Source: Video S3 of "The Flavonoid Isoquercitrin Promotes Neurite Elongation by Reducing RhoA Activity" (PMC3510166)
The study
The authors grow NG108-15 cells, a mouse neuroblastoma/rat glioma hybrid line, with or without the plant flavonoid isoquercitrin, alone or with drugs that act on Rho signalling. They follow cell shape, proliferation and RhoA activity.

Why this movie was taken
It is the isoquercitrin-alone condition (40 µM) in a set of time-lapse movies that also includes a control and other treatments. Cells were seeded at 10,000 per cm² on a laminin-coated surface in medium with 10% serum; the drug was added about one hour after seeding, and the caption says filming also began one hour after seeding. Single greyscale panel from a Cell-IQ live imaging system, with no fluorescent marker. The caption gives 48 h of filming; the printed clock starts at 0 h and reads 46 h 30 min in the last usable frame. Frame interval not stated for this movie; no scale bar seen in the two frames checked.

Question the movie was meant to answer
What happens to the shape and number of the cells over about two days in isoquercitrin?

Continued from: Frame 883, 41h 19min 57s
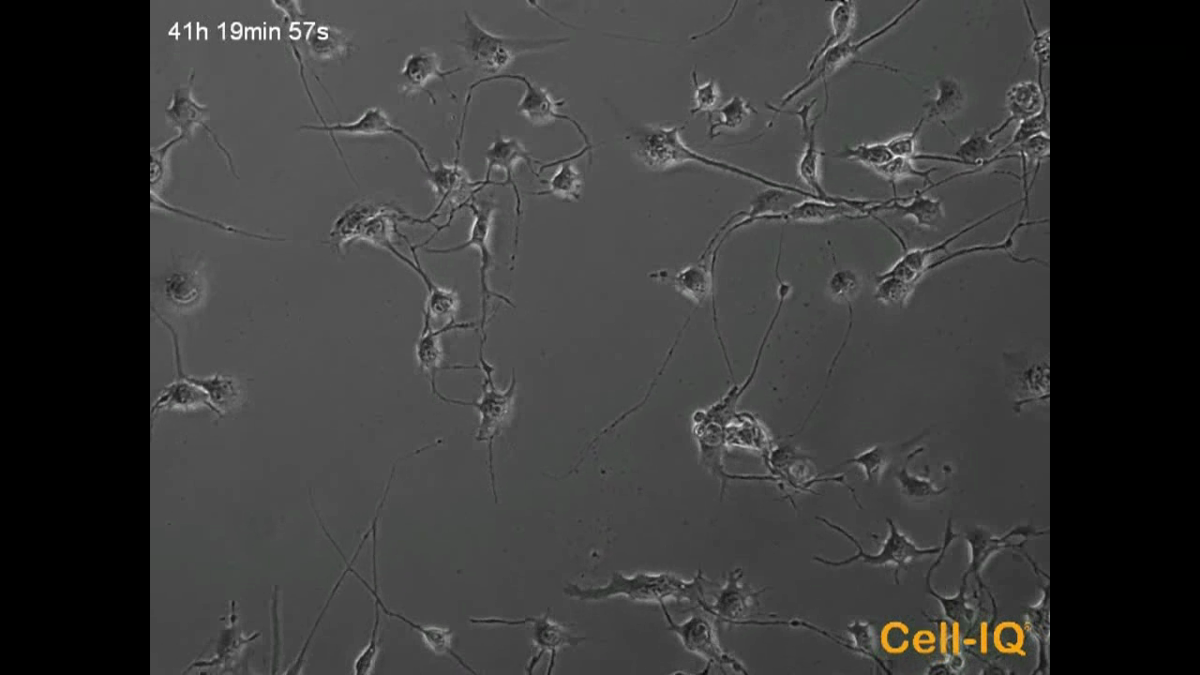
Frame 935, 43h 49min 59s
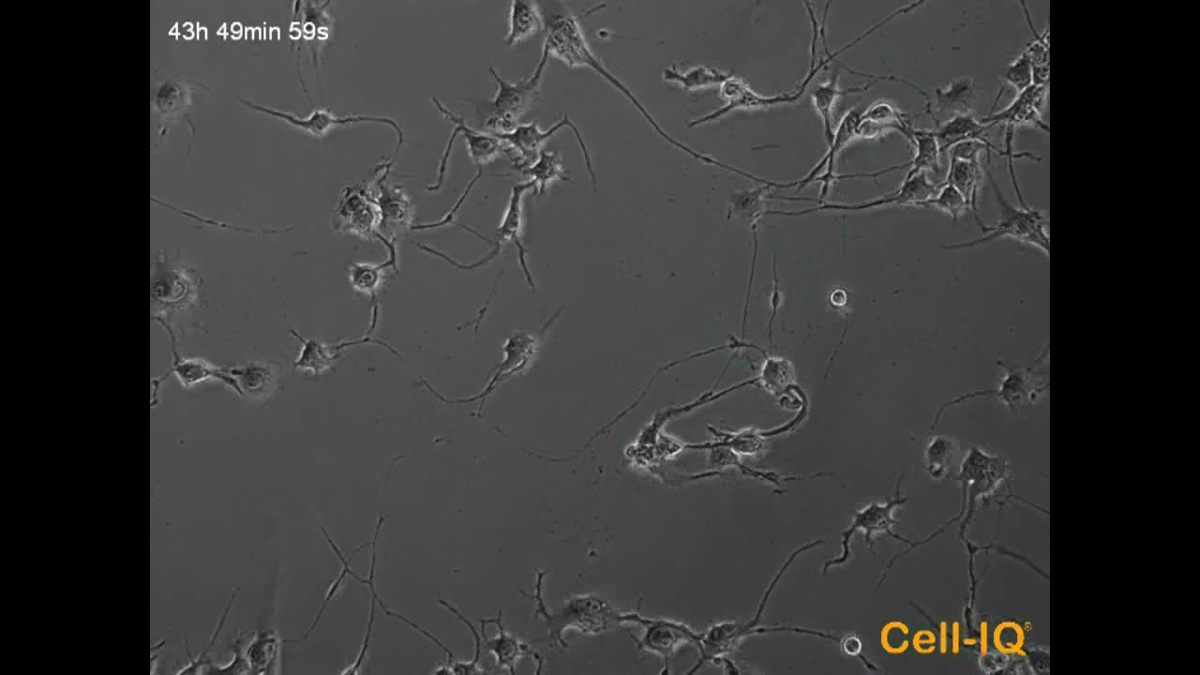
The cells keep lengthening processes by towing, and individual somas now travel along existing links. The granular cell that left the upper-right cluster reaches the top-centre group, its trailing process thinning and lengthening while its far end stays in the bundle. The soma hanging below that bundle glides steadily down to the lower knot over about two and a half hours. Its long beaded process bends into an arc behind it, while its upper link straightens to a thread, probably under actomyosin tension. The thread junction still holds beside it.

The knot also shows a thick process with a hooked end, which lifts clear between 41 h 50 min and 42 h 20 min and persists. A faint ring lay over the neighbouring cell at that spot just before, and this cluster carried a curled process at 28–34 h, so an existing coil unrolling is as likely as new outgrowth. Either way, its end seems poorly gripped by laminin.

A spread, granular cell with threads above and below shrinks to a small bright sphere within half an hour, its threads remaining. It seems too small for mitotic rounding, favouring death or detachment, but later frames must decide. The left group loosens again; no division is clear.

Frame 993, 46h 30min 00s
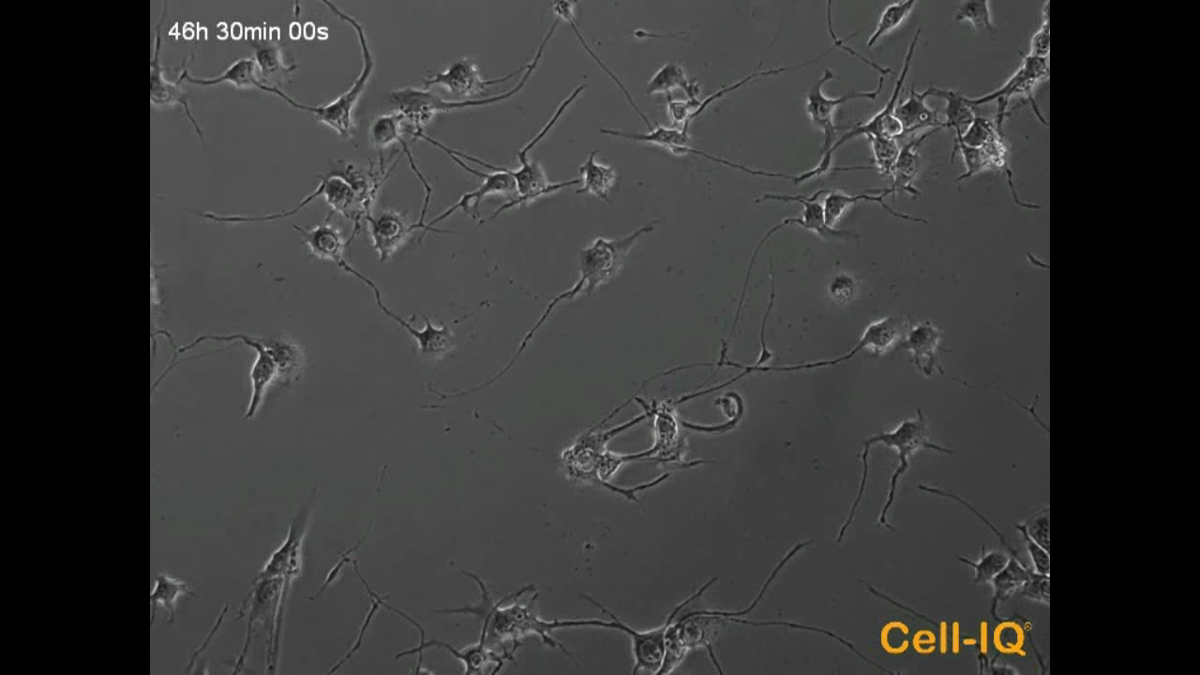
The cells end the movie still lengthening processes mostly by towing, with contraction close behind. The soma at the hook-bearing knot migrates away, drawing a straight process from the thread junction, which still holds. The hook keeps its curl without that soma, so it is mechanically independent of it. The isolated central cell climbs while its lower tip stays nearly fixed. A left-group cell does the same, leaving a beaded process within about an hour.

The small bright sphere flattens within 20 minutes and stays spread, which corrects my leaning toward death or detachment: reversible contraction fits better, although its threads vanish and it regrows none. In the upper-right cluster, a large stellate cell withdraws its arms and rounds up within half an hour, so strong contractility, probably RhoA/ROCK-driven, persists.

Two somas now adjacent beside the towed process met by migration, not division, and no division is clear here. The movie shows long processes alongside earlier probable divisions; attributing either to isoquercitrin needs the control.

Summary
NG108-15 cells set their shape by balancing integrin adhesion and actin-driven protrusion, probably Rac- and Cdc42-dependent, against actomyosin contraction, which RhoA/ROCK is known to promote. At 0 h many were round. Most flattened within 50 minutes, and by about 3 h many carried short processes that were often withdrawn within ten minutes. From 3 h to 24 h the cells also divided often: about 18 round cells became touching pairs, and most daughters respread within an hour. After that, only one further probable division was seen, at 40 h 30 min. By 26 h the cells were mainly bipolar or stellate and linked in loose, changing networks. From about 28 h processes grew long and thin, mostly because somas migrated away from anchored ends. Cells kept exchanging partners and gathering into knots, leaving large areas bare. By 46 h 30 min many processes spanned several body lengths, and few isolated cells were round. Contraction persisted: cells still withdrew arms and rounded up at the end.

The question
The movie answers the descriptive question. Shape is clear: round cells (0 h) flatten (50 min), form short, unstable processes (3 h), become bipolar or stellate (26 h 20 min) and end with long, thin processes (46 h 30 min). Number rises, then stops rising: counts by eye are roughly 38 cells at 0 h, 70 at 26 h 20 min and under 50 at 46 h 30 min, so cells must also leave or be lost. The area covered by cells and processes goes from about 6% to 18%, then only to 20%.

The study's control movie differs. It begins with a similar covered area, keeps dividing to the end, and reaches about 29% at 42 h; its final field is crowded with compact cells bearing mostly short processes. This supports longer processes and slower population growth in isoquercitrin. It is still one field per condition, cells can leave the field, and another isoquercitrin field from the study becomes more crowded than this one, so the size of the effect on number is uncertain. RhoA activity was not measured here, so neither change shows the mechanism.

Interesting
First, many long processes grow by towing: tips stay put while somas leave (28–31 h, 38–41 h, 46 h). Stretch is a known stimulus for neuronal growth (PMC4547500). Process length may therefore report motility and adhesion as much as growth-cone advance, although the central beaded process also advanced at its tip and partly withdrew. I am fairly confident for the tracked cells. Tracking tips and somas separately, with tubulin and growth-cone markers, would test it.

Second, rounding is often reversible. Knobbly cells respread at about 3 h, as did a small bright sphere near the end. In other cells, rounding outside mitosis also uses ROCK and actomyosin (PMC10165398), so roundness alone does not indicate mitosis or death. Contractility clearly persists in the drug, and in the study's movie of isoquercitrin plus the RhoA activator calpeptin most cells lose their long processes within about half an hour. I am confident of the reversals but less so of a RhoA cause. A RhoA FRET sensor, a ROCK inhibitor and a death dye would separate these explanations.

Third, some late mitoses look delayed. Many early cells stayed round for about an hour, one stayed nearly two hours before a perhaps three-way split at 24 h 10 min, and one over four and a half hours before becoming two-lobed at 40 h 30 min. This is two cells and a guess; a DNA marker and matched timing of control mitoses would show whether isoquercitrin slows division.

Fourth, thick processes with curled ends recur: in the upper-right clump early on, in the right-hand cluster at 28–34 h, and at the knot after 42 h, where the curl outlasted a nearby soma. Microtubules pushing against weak tip adhesion could bend them, which tubulin imaging and graded laminin could test.

